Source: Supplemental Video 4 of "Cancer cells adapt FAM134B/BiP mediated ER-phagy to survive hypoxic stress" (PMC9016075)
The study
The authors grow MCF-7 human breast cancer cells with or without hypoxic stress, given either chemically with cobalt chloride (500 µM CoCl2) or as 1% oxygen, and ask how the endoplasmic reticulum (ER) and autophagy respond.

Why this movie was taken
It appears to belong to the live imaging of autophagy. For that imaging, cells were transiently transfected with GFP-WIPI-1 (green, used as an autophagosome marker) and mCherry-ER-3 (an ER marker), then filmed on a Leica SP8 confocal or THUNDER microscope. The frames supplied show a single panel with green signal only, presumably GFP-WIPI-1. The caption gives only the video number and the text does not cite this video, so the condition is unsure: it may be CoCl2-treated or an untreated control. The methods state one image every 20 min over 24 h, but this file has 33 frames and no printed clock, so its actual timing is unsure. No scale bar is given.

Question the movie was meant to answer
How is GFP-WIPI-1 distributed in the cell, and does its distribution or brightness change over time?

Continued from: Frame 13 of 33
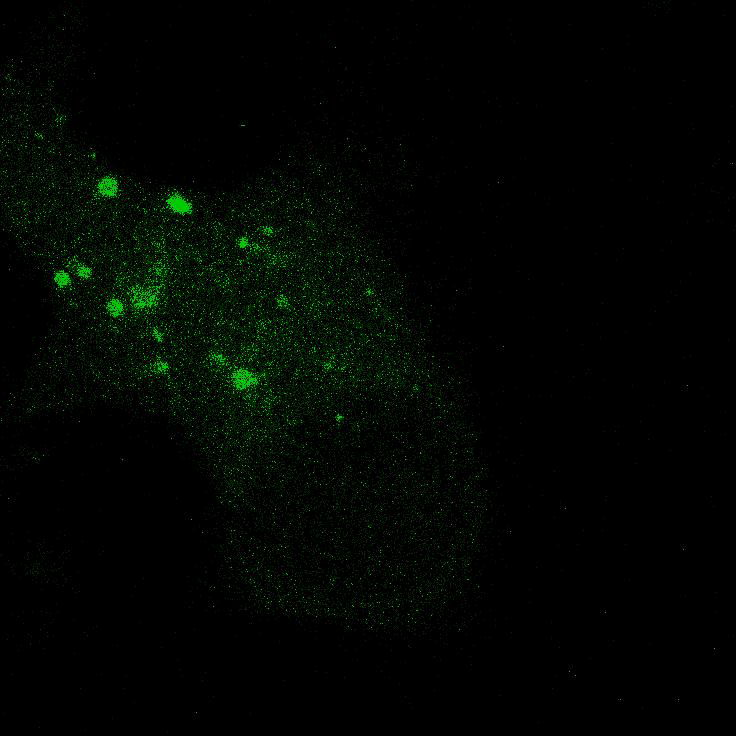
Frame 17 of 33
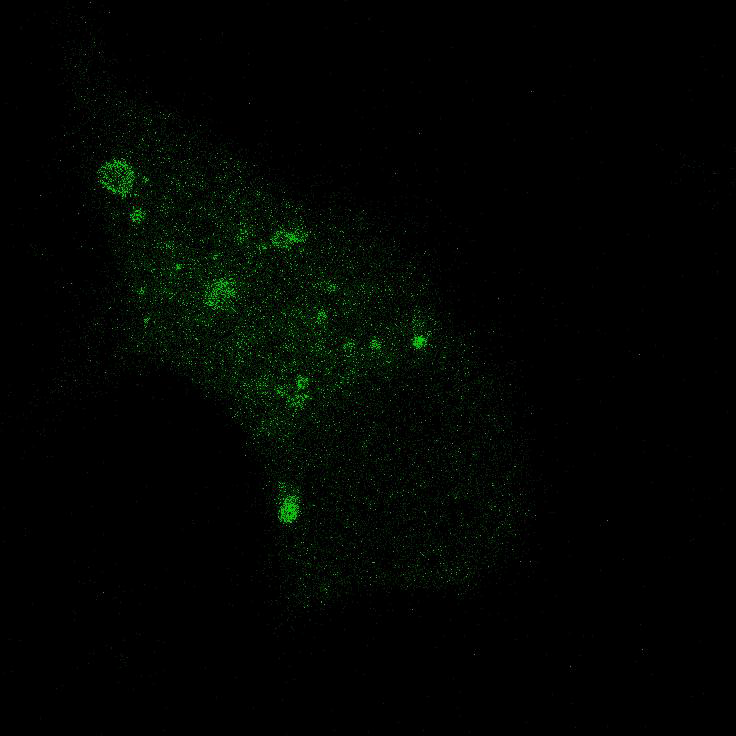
The cell loses nearly all its large, bright GFP-WIPI-1 bodies in a single step just after the last note, then carries mostly small, dimmer puncta, many near the nucleus, until large bodies appear again in the current frame. The gathering described at frame 13 was therefore not lasting. The arm's cytosol dims and then partly recovers over the same frames, which bleaching cannot explain. A shifted optical section or a thinner arm probably contributes, though clusters may also have dispersed, or WIPI-1 come off as PI3P was turned over.

The new large bodies are a broad, rounded one in the arm, a loose patch in mid-cell and an ovoid one where the nucleus meets the concave margin. The first is a clear ring about a fifth as wide as the nucleus, its rim about half again as bright as its centre. WIPI-1 probably coats the limiting membrane of a swollen endolysosome, autolysosome or other large vesicle. In other cells, GFP-WIPI-1 vesicles wider and dimmer than ordinary puncta form around engulfed bacteria, and more of them do so when PIKfyve is blocked [PMC3399381]; what fills this one is unknown. With the diffuse pool persisting, this still looks like fluctuation rather than sustained induction.

The cell also reverses its swing: the outer notch fills first, then the arm's concave side withdraws while the nucleus moves away from it, probably through protrusion along one flank and actomyosin retraction along the other.

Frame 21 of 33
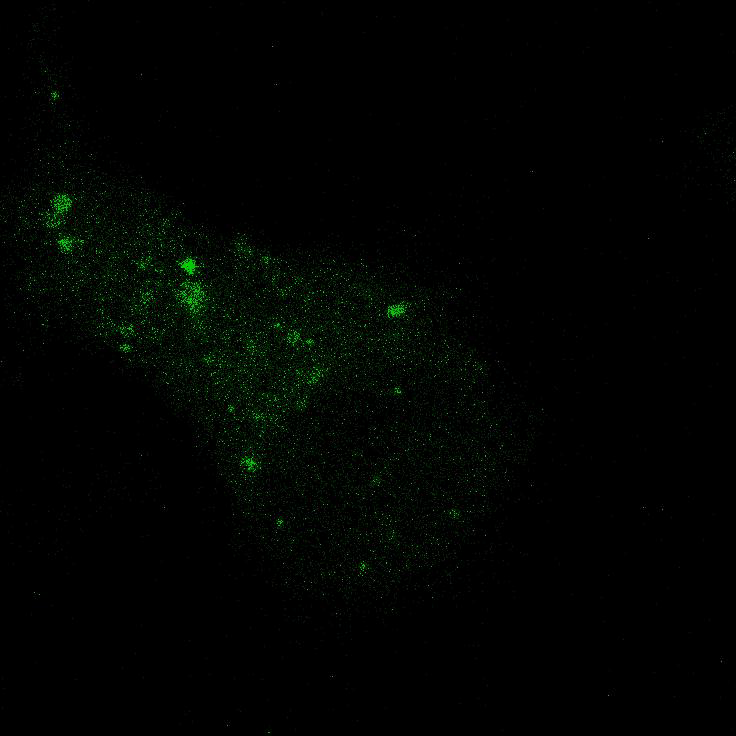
The cell swaps its large GFP-WIPI-1 bodies repeatedly over this interval, without building a lasting store. The broad body in the arm and the ovoid one beside the nucleus are lost first. Several bodies then crowd the arm, nearly all of them fade, and compact ones return, including a bright body against a loose patch. Because the signal recovers, bleaching cannot explain the dips; movement through the optical section or PI3P turnover could.

One body in the arm briefly shows a bright rim around a dimmer lumen, strengthening the case for WIPI-1 on a vesicle's limiting membrane, probably an enlarged endolysosome or autophagosome. A few small puncta now lie over and around the nucleus, probably in the thin cytoplasm there, but they are too few to show autophagy induction.

The cell swings toward its concave side again: the outer flank caves in, the arm reaches farther out, and the nuclear end rounds up and fills part of the concavity, probably through renewed protrusion and actomyosin retraction.

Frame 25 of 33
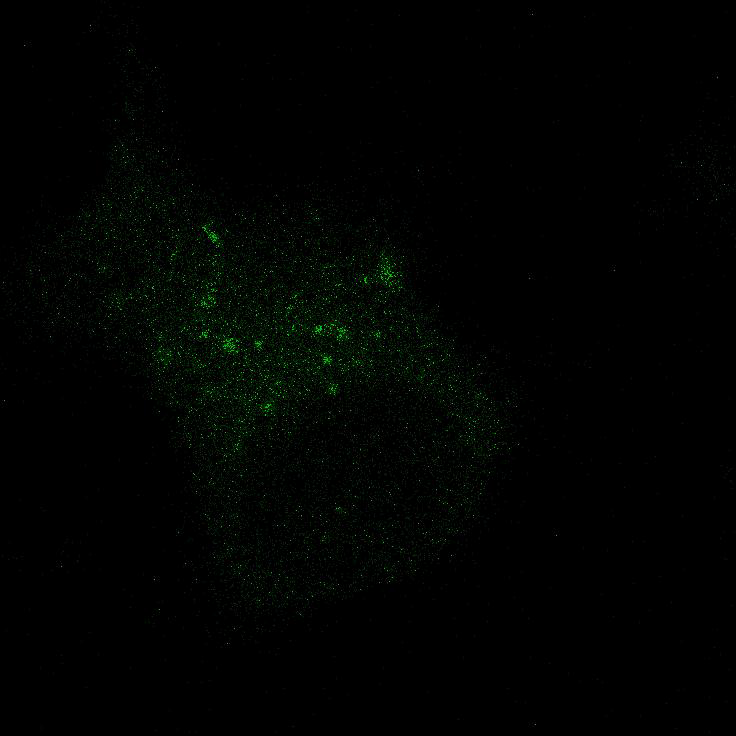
The cell first gathers its large GFP-WIPI-1 bodies at the outer end of the arm, then loses them in a single step before the current frame. Small puncta also become briefly more numerous through the cytoplasm, with two bodies over the nucleus, but this rise fades too. At the arm's end, a tangle of bodies and a tailed one give way to two round bodies touching each other, consistent with docking or fusion after microtubule transport. Meanwhile a body at the outer margin briefly shows a rim nearly twice as bright as its centre, another sign that WIPI-1 lies on the limiting membranes of large vesicles.

What remains is mostly small, dim puncta between arm and nucleus, and a short rod that could be an endosomal tubule. The cytosolic pool does not brighten as the bodies vanish; it dims, especially in the arm. Defocus, thinning or bleaching therefore probably contributes, and WIPI-1 release from membranes is not shown. Sustained autophagy induction remains unsupported.

The nuclear end draws out a pointed corner with a straight margin beside it, probably adhesion under actomyosin tension. The arm then broadens as its end shifts back toward the body, which may thin it.

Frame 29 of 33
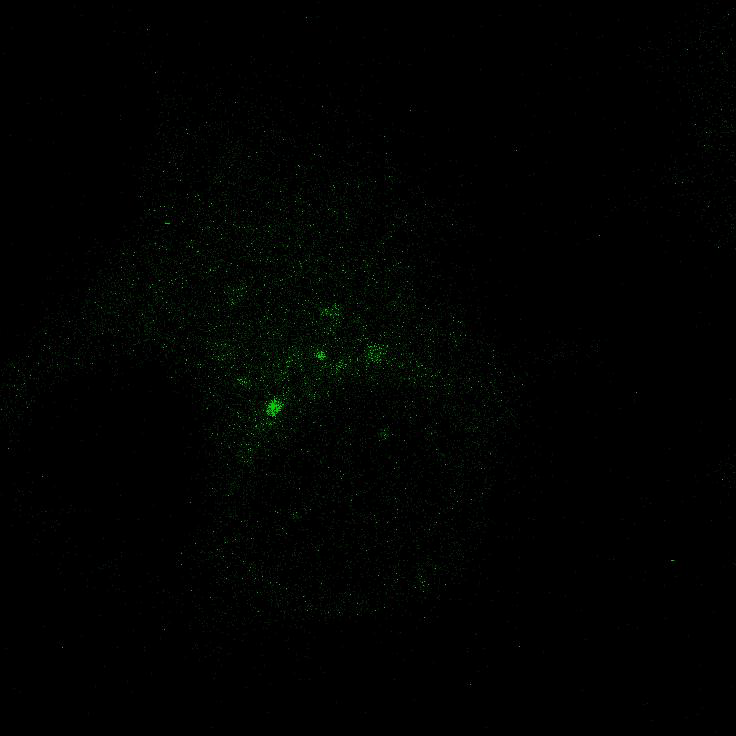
The cell ends this interval with fewer GFP-WIPI-1 bodies and a dimmer cytosolic pool, again without sustained autophagy induction. Two large bodies in the arm, a compact one against a broader, mottled one, appear and then vanish in one step. A single compact, bright body then comes up at the concave margin. Probably the same body next lies beside the nucleus, which would fit inward microtubule transport, although that margin also shifts.

That body is bright while the cytosol around it fades, so WIPI-1 must be strongly concentrated there, on a vesicle cluster, an endolysosome or possibly an aggregate. The dimming is strongest in the arm, which has broadened into a dome. Flattening, with less cytoplasm in the optical section, probably adds to any bleaching or loss of the reporter. WIPI-1 moving onto membranes is a poor explanation, since bodies became fewer.

The thin upper process and the pointed nuclear-end corner fade or withdraw, while a side process curves around the concave space, probably through continued adhesion release and protrusion.

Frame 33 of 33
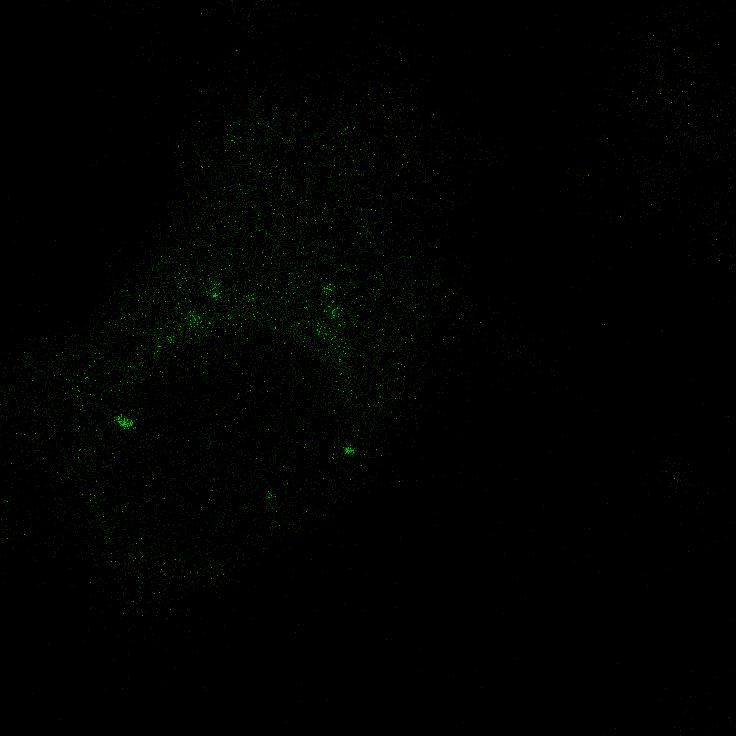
The cell moves its nucleus and cytoplasm into the concave space and withdraws the opposite flank, probably through renewed protrusion and actomyosin retraction. Neighbouring faint material shifts part of the way too, so stage drift may contribute. An untransfected neighbour would be invisible here, so one could have occupied that space and moved away.

The compact GFP-WIPI-1 body that came up just before the last note stays the brightest throughout, although it loses roughly a third of its signal by the end. It keeps to the concave side of the nucleus but slides along its flank as the nucleus advances, so local crowding or cytoplasmic flow could carry it as well as the inward transport suggested earlier. At 20-min intervals it would outlast a typical phagophore site. It changes from rounded to elongated, so an endolysosome or vesicle cluster is plausible, though an aggregate remains possible.

Other bodies stay short-lived: a broad, tailed one in the arm soon fades, and dim puncta capping the nucleus end the movie, with one brighter punctum on its far side. The arm's cytosol dims a little further while the pool around the nucleus holds nearly steady, without a lasting gain in puncta. Overall, WIPI-1 redistributes repeatedly while its signal declines, and the movie shows no sustained autophagy induction. It cannot measure flux, and the treatment remains unknown.

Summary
WIPI-1 normally cycles between the cytosol and PI3P-bearing membranes, both phagophore sites near the ER and endosomes. This MCF-7 cell shows both presumed GFP-WIPI-1 pools from frame 1: a diffuse cytoplasmic pool, and bright bodies crowded mainly on one side of the nucleus. Through frames 2–13 the bodies regroup, separate and travel with the cytoplasm, only loosely coupled to the nucleus. Their one clear rise in number, by about half at frame 8, is mostly gone at frame 9. From just after frame 13 to frame 29, large bodies are lost and reappear several times, sometimes in one step. One compact body persists near the nucleus from frame 28 to the end. Meanwhile the total signal falls to half by frame 6 and about ninefold by frame 33. The cell narrows into a crescent (by frame 10), swings to and fro, and finally moves its nucleus into the former concave space, probably through actin protrusion and actomyosin retraction; an unlabelled neighbour could also have shaped that space. At 20-min intervals the movie would span about 10.7 h. However, 20 min over 24 h would give about 72 frames, as in two bright-field files of the same paper, so the interval here may differ.

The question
The movie answers the descriptive question partly. GFP-WIPI-1 is diffuse in the cytoplasm, lower over the nucleus, and concentrated on puncta and larger bodies, mostly beside the nucleus and in the arm (frames 1, 5, 10 and 17). Its distribution changes repeatedly, without a sustained rise in bodies. Brightness falls from frame 2 onward, and a few bodies and dim perinuclear puncta remain at frame 33. Bleaching, cell flattening, focal change or reporter loss could explain that decline. Supplemental Video 3, another single-signal film in the same format, fades even faster in a different cell, so fading need not report autophagy. The movie does not show whether hypoxic stress alters autophagy: the treatment is unknown, there is one cell and no identified control, and WIPI-1 puncta alone do not measure flux.

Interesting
1. Some large bodies are ring-like (clearest in frames 9, 17, 19 and 23; partly in 12), with rims about 1.5 to 2 times as bright as their centres. The largest, at frame 17, is about a fifth as wide as the nucleus, which favours a swollen endolysosome or autolysosome over a simple autophagosome. Confidence is moderate to high that they are vesicular and low on identity. Z-stacks with LAMP1, RAB7 and LC3, plus VPS34 and PIKfyve inhibitors, would test this.

2. One compact body probably persists through frames 28–33 while others come and go. At 20-min intervals it would outlast a typical phagophore site, so it could be a stable endolysosome, a vesicle cluster or an aggregate of reporter. Confidence is moderate that it is one body, because it can be followed in every frame, and low on identity. FRAP, a PI3P-binding mutant and faster 3D imaging would separate these.

3. The bodies favour one side of the nucleus early, yet the nucleus and bodies often shift by different amounts. Microtubules, perhaps from a centrosome there, may position the vesicles separately from the nucleus. Confidence is moderate for the loose coupling and low for the cause. Imaging microtubules and the centrosome, with nocodazole or dynein inhibition, would test it.

